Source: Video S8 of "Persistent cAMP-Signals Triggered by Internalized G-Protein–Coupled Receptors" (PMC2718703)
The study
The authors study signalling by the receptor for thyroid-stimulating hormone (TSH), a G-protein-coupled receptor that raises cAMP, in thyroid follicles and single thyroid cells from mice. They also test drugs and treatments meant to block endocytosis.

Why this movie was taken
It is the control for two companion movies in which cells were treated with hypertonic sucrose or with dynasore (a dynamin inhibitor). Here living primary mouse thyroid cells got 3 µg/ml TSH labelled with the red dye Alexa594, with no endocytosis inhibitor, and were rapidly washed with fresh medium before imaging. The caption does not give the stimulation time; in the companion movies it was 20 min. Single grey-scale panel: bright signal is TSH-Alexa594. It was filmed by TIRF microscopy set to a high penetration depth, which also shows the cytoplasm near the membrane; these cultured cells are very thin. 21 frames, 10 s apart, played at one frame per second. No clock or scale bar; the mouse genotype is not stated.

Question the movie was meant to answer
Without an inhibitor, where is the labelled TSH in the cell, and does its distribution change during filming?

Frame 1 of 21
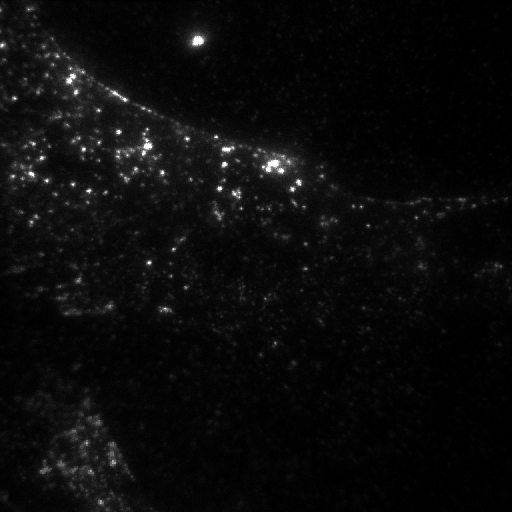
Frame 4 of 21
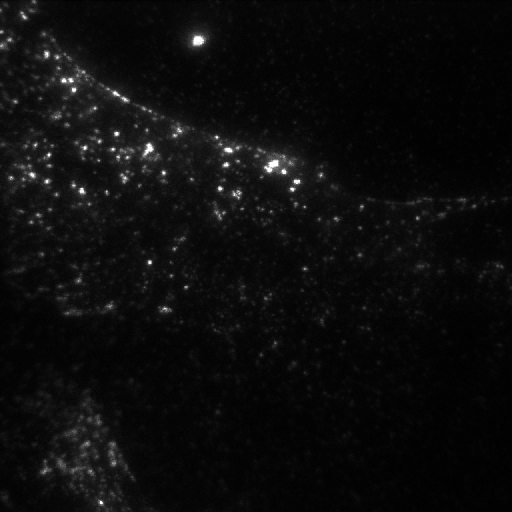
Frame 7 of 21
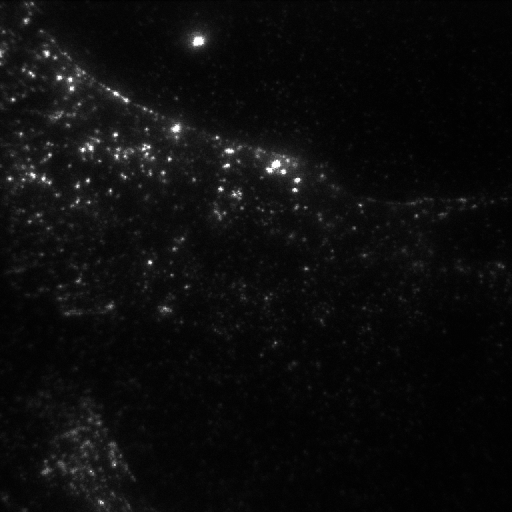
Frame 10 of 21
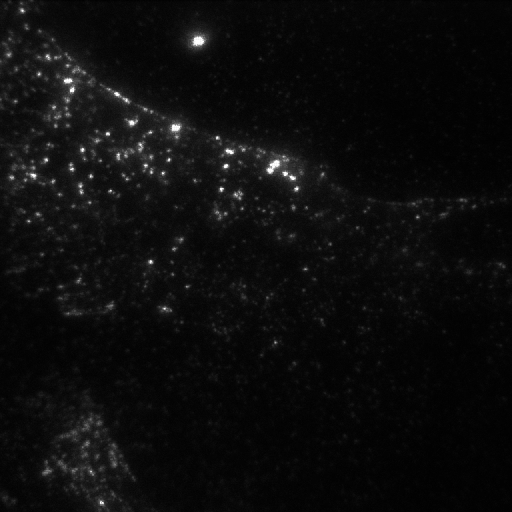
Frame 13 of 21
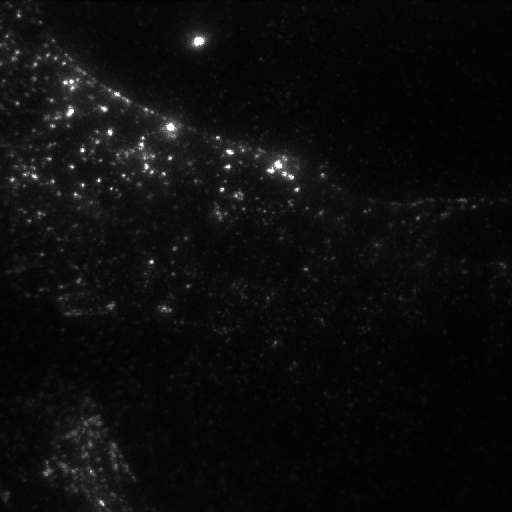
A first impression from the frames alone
One cell has a lively domain and a nearly frozen domain of TSH puncta, with a fairly sharp boundary. Seen: clusters form, split and travel in the puncta-rich part. The column of similarly bright puncta just along the edge keeps almost the same arrangement throughout, and the marginal cluster only loosens and tightens locally. Many dim puncta and streaks in the lower part stay put. Known: endosome motion depends on microtubules, motors and actin tethering, while pits and surface clusters stay nearly fixed. Inference: either the bright static puncta are a different compartment (tethered endosomes, surface clusters or adherent hormone), or the cell has a local zone of permissive transport. Because bright puncta occur on both sides, brightness alone does not predict mobility. Any cell-wide mobility figure would mix the two populations.

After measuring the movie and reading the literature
Some hormone spots stay fixed, others roam
In one mouse thyroid cell, 8 of 10 bright spots of labelled thyroid-stimulating hormone in one small patch kept their places for 90 seconds against 16 of 55 equally labelled spots in the crowded area beside it, but fixed spots also lie among the moving ones, so the cell is a patchwork rather than two halves.

The control movie asks where labelled TSH sits when endocytosis can run. The first reader saw a lively and a nearly frozen domain in one large cell, with a fairly sharp boundary. First the limits: this is one cell, the frozen column is about ten puncta picked by eye, and nothing in the movie separates surface from internal TSH. The cause is therefore untested.

The contrast is real. Of bright puncta in frame 1, 8 of 10 in the column kept their place for 90 s and 16 of 55 in the puncta-rich area; starting from frame 10, 9 of 9 and 16 of 52. Matching brightness and crowding leaves it intact (97% and 36% of repeated detections). Brightness does not set mobility, as the reader said.

The two-domain map is not supported. At x 20-40 and 80-100, inside the lively area, 8 of 11 and 4 of 8 stay put; past the column, 1 of 4 and then 0 of 4 do. Within the left area fixed and moving puncta show no grouping (p = 0.47), in a test that would find one compact group. The reader was partly right about sharpness: near the column, persistence jumps from 0 of 7 at x 135-155 to 2 of 2 at 155-195 and 8 of 10 in the column, and a step, placed after seeing the data, fits better than a gradient. Few puncta lie in the gap, so its place and width are unresolved.

Other movies give mixed guidance. Bright puncta are mostly fixed under sucrose (91 of 111) and dynasore (75 of 84), and almost all move in Video S3 (1 of 49 kept). But Video S6, also uninhibited, has 18 of 44 fixed. So fixed puncta are not peculiar to blocked entry, and sucrose alters actin by the paper's own account. I infer two populations, moving endosomes and puncta held at or below the membrane, at about 65%; surface clusters and tethered endosomes are near equal. A local transport zone stays possible (about 22%), and stuck hormone is unlikely on thin evidence, one bead.

The paper describes a highly dynamic TSH network and displays unchanged structures in white in Figure 9, without a mobility count that I found. Fixed and moving endosome regions are known (PMC4930482), as are minutes-long clathrin plaques (PMC2731173) and actin-tethered endosomes (PMC5469940). What is left is a single-cell TSH example of a known kind, and a caution that a cell-wide mobility figure would mix populations.

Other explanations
1. Local zone that permits or forbids transport: about 22%. For: whole-field grouping p < 0.001; column more stable than 408 of 408 left windows; contrast survives matching; step fits better than a gradient. Against: fixed puncta inside the lively area, motion beyond the column, no grouping within the left area, about 10 column puncta in one cell. Microtubules and actin not seen.
2. Hormone stuck to glass or debris: about 7%. For: fixed; S9 shows isolated bright spots outside its cells. Against: column net motion 1.9, 2.0 px against 0.7, 0.5 px for the bead, but that is one bead detected twice. Weak against: nearby dim puncta (n = 3) moved 1.6, 1.9 px, while edge tracks (n = 2 and 1) disagree: 0.4, 0.4 and 2.6, 4.3 px.
3. Tracking or crowding artefact: about 4%. For: neighbours moving lower the patch correlation; selected tracks. Against: crowding-matched 97% and 36%, events visible by eye.
4. Unseen fast shuttling in the column: about 1%. Correlation falls smoothly 0.97 to 0.92; faster imaging of this cell does not exist.
5. Height or focus difference: not excluded, about 1%. Widths: column static 1.41, left static 1.65, left mobile 1.44 px, no clear trend.

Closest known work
PMC4930482 (opened by keyword) is nearest: a relatively immobile perinuclear vesicle cloud and a dynamic periphery in one cell, with displacement maps. Same: fixed and moving endosomal vesicles, regionally grouped. Different: acidic/CD63 vesicles, mechanism RNF26; here TSH, nucleus not marked, fixed patch near a free edge. Left as new: only the TSH cargo in a primary thyroid cell, n = 1 cell.
PMC2731173 (opened by keyword): clathrin plaques on the adherent surface last 271 +/- 141 s, pits about 62 s. Same: fixed puncta lasting minutes. Different: clathrin/AP-2, not ligand.
PMC5469940 (opened by keyword): myosin VI tethers APPL1 endosomes to cortical actin. Different: HeLa, no ligand mobility map.
PMC5585343 (opened by keyword): same ligand and cell type, traffic to the trans-Golgi network; no fixed/moving map in the passages found.
PMC3167862 (abstract only): Rab5 endosome tracking, dynein.
Searches: checks.

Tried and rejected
Two-domain map: rejected; a local abrupt change is kept. Brightness or crowding as the cause: rejected by matching. Drift, bleaching, spliced frames: not the cause. Separate 3.7 px slide of the column from box correlation: not borne out by single puncta (about 2 px). Punctum width as compartment marker: uninformative. Withdrawn from my first report: that static puncta share the edge's drift (n = 3 edge tracks disagree), that S7 and S9 are static for all puncta (true for bright ones only), that a step fits barely better than a smooth curve.

